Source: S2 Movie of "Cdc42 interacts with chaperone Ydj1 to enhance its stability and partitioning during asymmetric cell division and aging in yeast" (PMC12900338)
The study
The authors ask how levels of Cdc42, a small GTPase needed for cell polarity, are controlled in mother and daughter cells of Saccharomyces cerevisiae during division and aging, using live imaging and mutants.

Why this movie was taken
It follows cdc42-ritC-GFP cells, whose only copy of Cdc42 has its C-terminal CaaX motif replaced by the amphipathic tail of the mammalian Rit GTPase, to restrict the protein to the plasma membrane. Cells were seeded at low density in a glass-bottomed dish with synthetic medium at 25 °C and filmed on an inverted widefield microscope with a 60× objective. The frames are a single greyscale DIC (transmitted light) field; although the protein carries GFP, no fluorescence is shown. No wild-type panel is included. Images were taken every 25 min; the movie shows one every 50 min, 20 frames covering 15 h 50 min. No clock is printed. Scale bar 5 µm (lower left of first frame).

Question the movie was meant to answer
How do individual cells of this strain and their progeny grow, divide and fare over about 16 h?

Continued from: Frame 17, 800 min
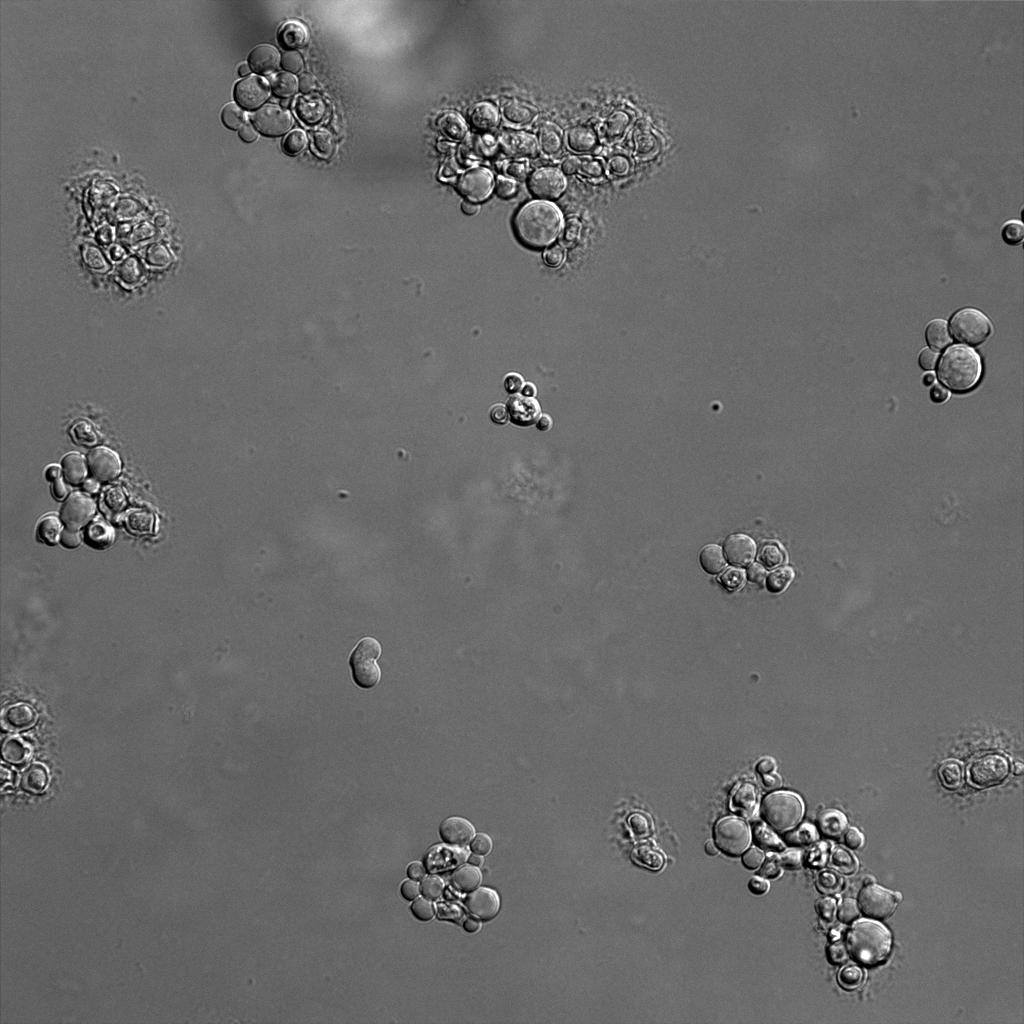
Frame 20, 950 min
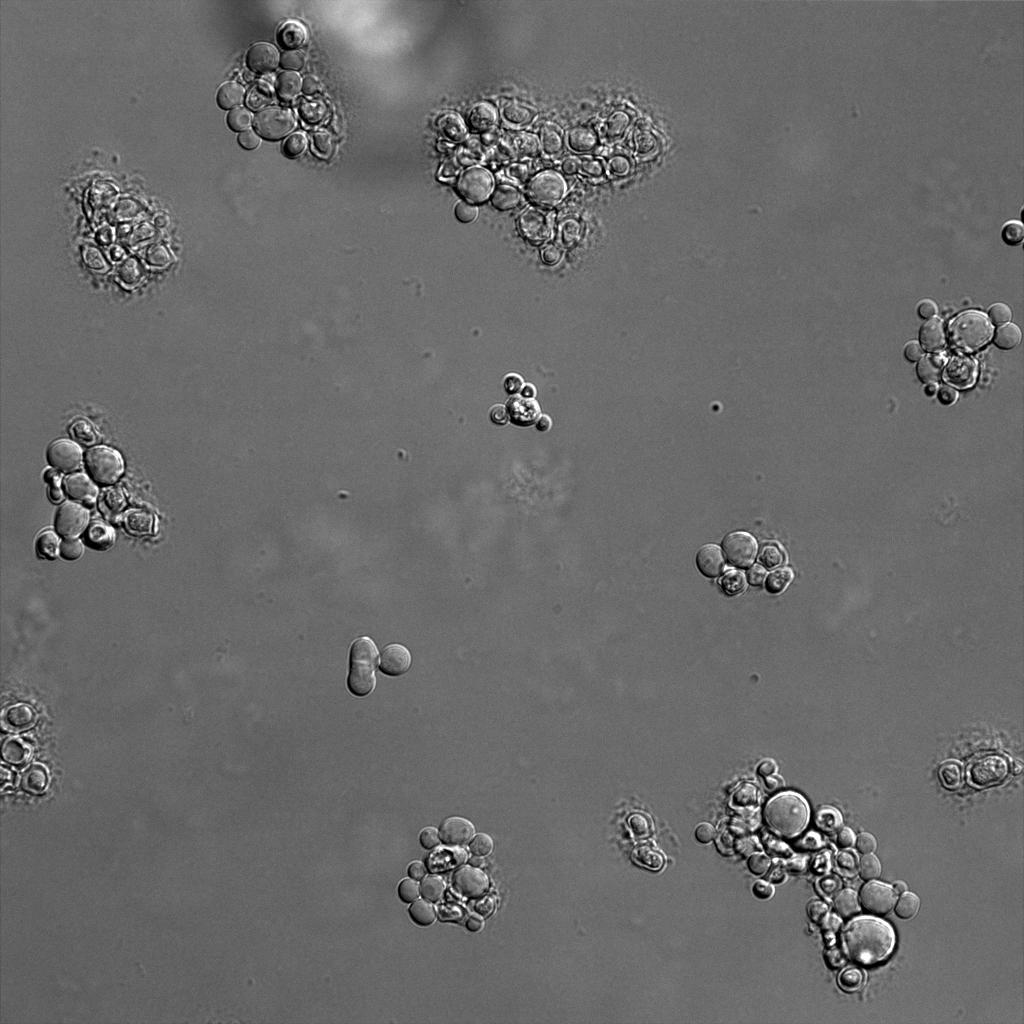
Lysis and budding continue together to the end, so this Cdc42 sustains division but not reliable survival. By 850 min the top-centre giant, a large left-hand mother in the lower-right cluster, a big daughter of the bottom-centre pair and the large right-hand mother had all burst, and by 900 so had the top-left mother that began with two outgrowths. The lower-right mother's small bud survived and enlarged, and the right-hand mother's big daughter now carries two buds among other new small bodies. Two lower-right giants, about 10 and 11 µm across, remain intact, so size probably raises the risk without setting the moment of rupture.

The lower-right cell with two protrusions enlarged both within 50 min, and a third, smaller one appeared by 900. Two Cdc42 sites probably shared growth, whereas normal yeast resolve to one; slowing Cdc42's exchange with the cytosol is known to delay that resolution (PMC4728132).

The late single made a round bud at its waist by 900, already about 6 µm and as wide as a lobe, while a bright line, perhaps a septum, crossed the waist. The lobe had taken hours. Its block was therefore probably in starting growth, not sustaining it. Without fluorescence or wild type, the movie cannot tie these fates to Cdc42 levels.

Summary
Budding yeast use active Cdc42 at the plasma membrane to choose a growth site, direct secretion and organise septins. Here the only Cdc42 carries a Rit tail, which should hold it at the plasma membrane. That version supports budding: between 0 and 200 min many cells budded, some repeatedly, and two lower-right groups merged into a cluster. Some cells grew two outgrowths at once from the start.

Survival was unreliable. The large lower pair burst by 100 min and other large mothers by 150 min, leaving ragged remnants in spilled contents. From 400 to 850 min, lysis spread through large cells, including several that had swollen without budding; four upper-right neighbours burst between 450 and 550 min. Some other cells shrank and turned refractile without obvious spillage. Small progeny often kept growing, even attached to a dead mother, but many later enlarged and died.

By 950 min the upper-left cluster and the right-edge pair held essentially only remnants, while several lineages, including the right-hand, bottom-centre and lower-right ones, still had smooth cells and small buds. A single that stayed round for about 350 min slowly drew out a lobe, then made a round bud within 50 min.

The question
The movie answers this partly. It clearly shows that individual fates diverge: cells bud and divide, but many enlarge excessively and lyse, and whole lineages are lost. Budding is plain at 50–200 min, lysis at 100–200 and 400–850 min, and continued budding beside remnants at 950 min. Large cells, often mothers, die most conspicuously, but some small cells die and two lower-right giants persist to the end.

The movie can't show whether these fates are specific to this strain, because there is no wild type, or whether they follow Cdc42 levels, because there is no fluorescence. The paper's wild-type movie follows one trapped mother that kept budding for about 53 h, then collapsed internally without bursting; a single cell under different conditions is not a matched control. Replicative age is unknown, and crowding obscures many pedigrees.

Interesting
1. Enlarged cells burst within one 50 min interval, some with a pointed tip and some without. Growth uncoupled from budding may overload the wall. The association looks strong, but the cause is uncertain. Sorbitol support, wall-integrity reporters and size measurements beside wild type would test it.

2. Cells died in two ways: rupture with a halo, or lasting refractile shrinkage without obvious spillage. A refractile look alone was not death: the right-edge cell at 500 min and the single at 600 min both recovered within 50 min. These could be separate pathways or different rates of leakage. I am fairly sure of the appearances and unsure of the mechanism. Propidium iodide with a cytosolic reporter, filmed every few minutes, would separate them.

3. Some cells enlarged two buds together (top left, 0–50 min; lower right, 100–150 and 800–850 min), and the late single grew a broad-necked lobe before a round bud. Cdc42 sites may fail to resolve to one, or to focus tightly. Earlier work saw this allele polarise to several sites, with 45 simultaneous double-bud events in 250 cells (PMC4383620). In other slow-exchange strains, multibudded cells gave anucleate or aneuploid progeny (PMC4728132), a possible reason for failed cells here. My confidence in double budding is fairly high, and in its link to death low. Imaging a Cdc42-GTP biosensor with septin and nuclear markers would test both.

